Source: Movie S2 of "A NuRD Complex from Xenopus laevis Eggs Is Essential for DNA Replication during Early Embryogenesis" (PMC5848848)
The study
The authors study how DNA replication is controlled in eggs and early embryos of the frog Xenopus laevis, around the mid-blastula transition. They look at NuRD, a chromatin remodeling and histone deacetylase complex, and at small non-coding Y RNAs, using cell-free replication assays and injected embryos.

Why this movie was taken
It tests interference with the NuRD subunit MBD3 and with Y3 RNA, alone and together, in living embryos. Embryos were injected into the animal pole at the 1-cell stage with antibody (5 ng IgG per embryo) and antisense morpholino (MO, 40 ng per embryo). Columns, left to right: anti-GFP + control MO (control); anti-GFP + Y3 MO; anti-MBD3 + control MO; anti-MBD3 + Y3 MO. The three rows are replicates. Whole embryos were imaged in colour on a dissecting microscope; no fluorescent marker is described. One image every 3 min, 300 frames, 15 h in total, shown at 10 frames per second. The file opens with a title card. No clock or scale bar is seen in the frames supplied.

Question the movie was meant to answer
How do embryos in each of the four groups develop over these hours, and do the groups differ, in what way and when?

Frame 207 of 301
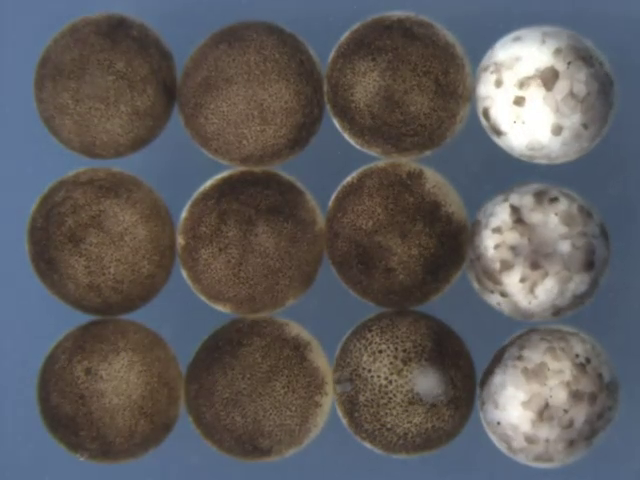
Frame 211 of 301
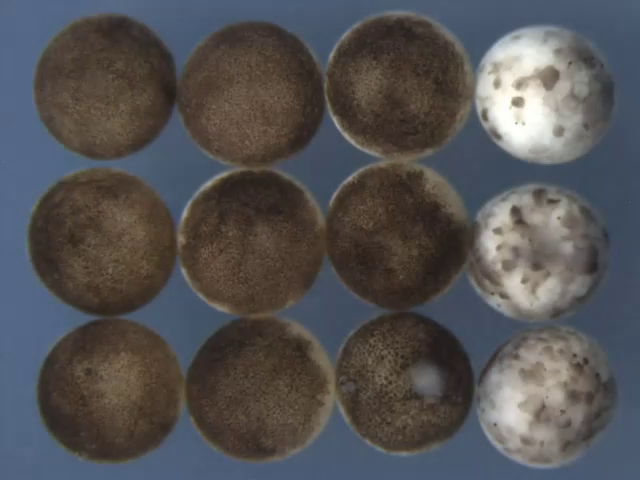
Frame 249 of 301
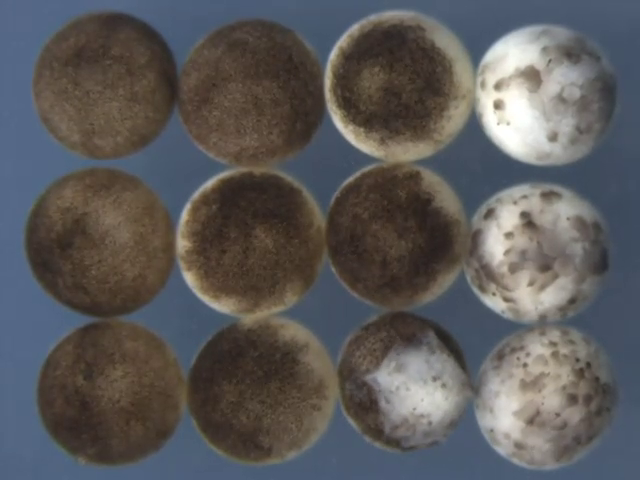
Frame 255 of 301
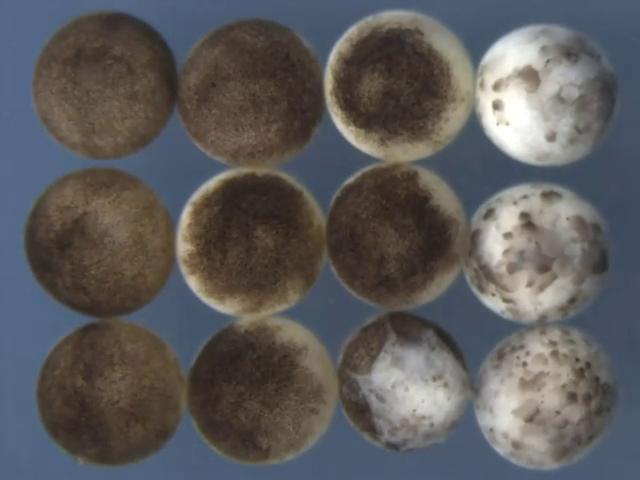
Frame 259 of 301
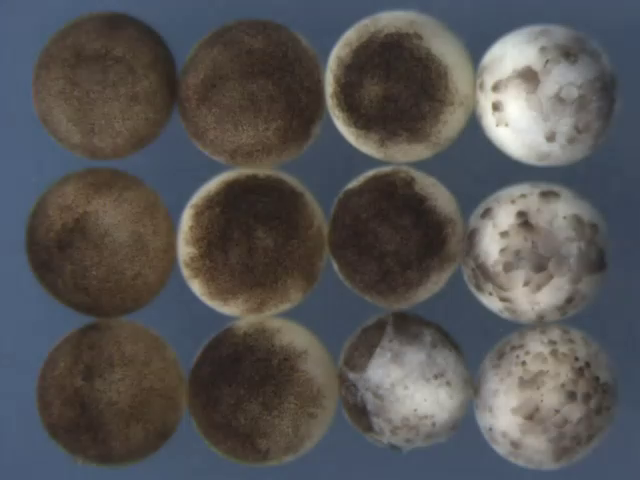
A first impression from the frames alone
Abrupt, lasting shrinkage of the whole embryo precedes an open hole. Seen: two anti-MBD3 embryos become smaller and darker within one or a few frames (around frame 210 and just after frame 255). They do not rebound, and they show an enlarging opening only many frames later. Established: cytoplasm is nearly incompressible, so a fast size drop needs fluid loss or a change of shape along the viewing axis. Inference: a small leak from the blastocoel or perivitelline space, or a cortical contraction, may be an early step in collapse. No shrinkage of this kind is evident in the control or Y3 MO embryos, so it could serve as an early warning of rupture.

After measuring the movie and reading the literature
Two dying frog embryos suddenly shrink, then open
Two of three frog embryos injected with anti-MBD3 antibody shrank by several percent in sudden steps that lasted, and opened widely about an hour or so later, but sick embryos that never opened also shrank and embryos in a second movie opened without it, so it is not a reliable warning of rupture.

A frog blastula is a ball of cells around a fluid cavity, under a thin roof. The first reader proposed that two anti-MBD3 embryos shrink abruptly, long before they open, and that this could warn of rupture.

Two things should be said first. Whether fluid was lost cannot be tested in a top view. And the warning claim was tested and failed.

The shrinkage itself is real in 2 of 3 anti-MBD3 embryos. The bottom one lost 4.0% of its radius around frames 208-213, two thirds of it in one 3-minute frame. The middle one fell in steps at 244 and 256, 8% in all. Noise is about 0.05 px. Surface texture contracted 6-8% in the same frames while control embryos stayed still. Neither rebounded for tens of frames, though both enlarged again once torn. Much of the reported darkening is a whole-field exposure change at frames 208 and 256. That the main drops fall in these windows is unexplained; the step at 244 does not.

The likeliest reading is that the cavity deflates through a small breach. The middle embryo's smooth surface becomes lumpy and folded, as if its roof settled on the yolk cells. In the bottom embryo a streak is visible before the main drop, where the tear later grows. So the drop may follow the first breach, and only the wide opening comes later, from about frames 228 and 280. Active contraction or a change in height remains possible.

Counts against specificity: 3 of 3 Y3 MO embryos and the third anti-MBD3 embryo shrank 3-5% near frames 266-290 without tearing open by the end; Figure S5 still shows them with coherent dark caps at 20 h. In Movie S1, 0 of 6 NuRD-antibody embryos showed a clear drop before opening, and 1 of 3 control-serum embryos shrank 3.9% with no hole. In 2 double-injected embryos white cells appear just before the drop, and the third opens without one. The two embryos stand out by how much of the fall occurs in one frame, but total durations overlap with the others.

The paper reports delay, arrest and death, not size. Nearest opened work is sudden dissociation and osmotic lysis of injured Xenopus blastulae (PMC2733083); collapse of human blastocysts is a known poor sign (abstracts). What is left is a careful description of how two embryos died. It shows nothing specific to NuRD. Cavity dye and a side view would settle the mechanism.

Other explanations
1. Active tissue contraction (apoptotic or wound-type actomyosin) that squeezes out fluid: about 18%. For: texture contracts inward. Against: folds and lumps suggest slack tissue. Not separable here.
2. Constant-volume shape change (taller, narrower): about 10%. For: no side view. Against: a slack dying embryo should flatten and widen.
3. Perivitelline fluid loss or envelope failure: about 4%. Against: the pigmented tissue itself contracts.
4. Exposure, focus, magnification or encoding artefact: about 3%. For: the exposure steps are real and coincide; they shift other outlines by up to about 0.5 px, occasionally more in torn embryos. Against: 2-4 px drops and 6-8% strains confined to one embryo at a time; no 12-frame periodicity. A mechanical knock at the light change as trigger is possible and untested.
5. Separate question, early warning of rupture: not supported. 4 of 4 shrinking Y3 MO / top anti-MBD3 embryos had not torn open by the end; in 2 of 2 measurable double-injected embryos white cells appear just before the drop.

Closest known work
Nearest opened: PMC2733083 (passages). SAMDC-overexpressing Xenopus embryos dissociate suddenly around the mid-blastula transition by apoptosis, starting at the injection site, and lyse by osmotic shock in hypotonic medium. Same: sudden loss of integrity after early injury. Different: perturbation; no shrinkage before opening in the passages read. Left as new: only the stepwise size drop about an hour before wide opening, in 2 embryos.
PMC10546075 and PMC6993169 (abstracts only): spontaneous collapse of human blastocysts in time-lapse, the latter using >50% volume reduction; linked to poorer outcome. Same: sudden deflation in poor embryos. Different: mammal, much larger relative loss.
PMC5031333 (keyword search inside): nothing relevant.
PMC5848848 (source, opened): death, no size. Other searches found no report of sudden frog embryo shrinkage; open-access title/abstract search only.

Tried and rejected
Watershed areas: discarded, embryos merged. Artefact as main cause: tested by ratio outline, neighbours, texture flow, mod-12 test; rejected. Duplicate frames: none. 'Absent in Y3 MO': rejected, 3 of 3 shrink. 'Shrinkage first, opening later': rejected in 2 double-injected embryos (white cells 138-141, main drops 140-143 and 145-149); the third opens with no clear drop; weakened in the bottom anti-MBD3 embryo by the earlier streak. 'A distinct fast class': only partly held. Largest one-frame share of the fall is 0.59-0.66 in the two embryos against 0.13-0.29 in the non-opening shrinkers and 0.25-0.43 in two double-injected ones, but 10-90% times overlap (1, 2 and 6 frames against 3-18).

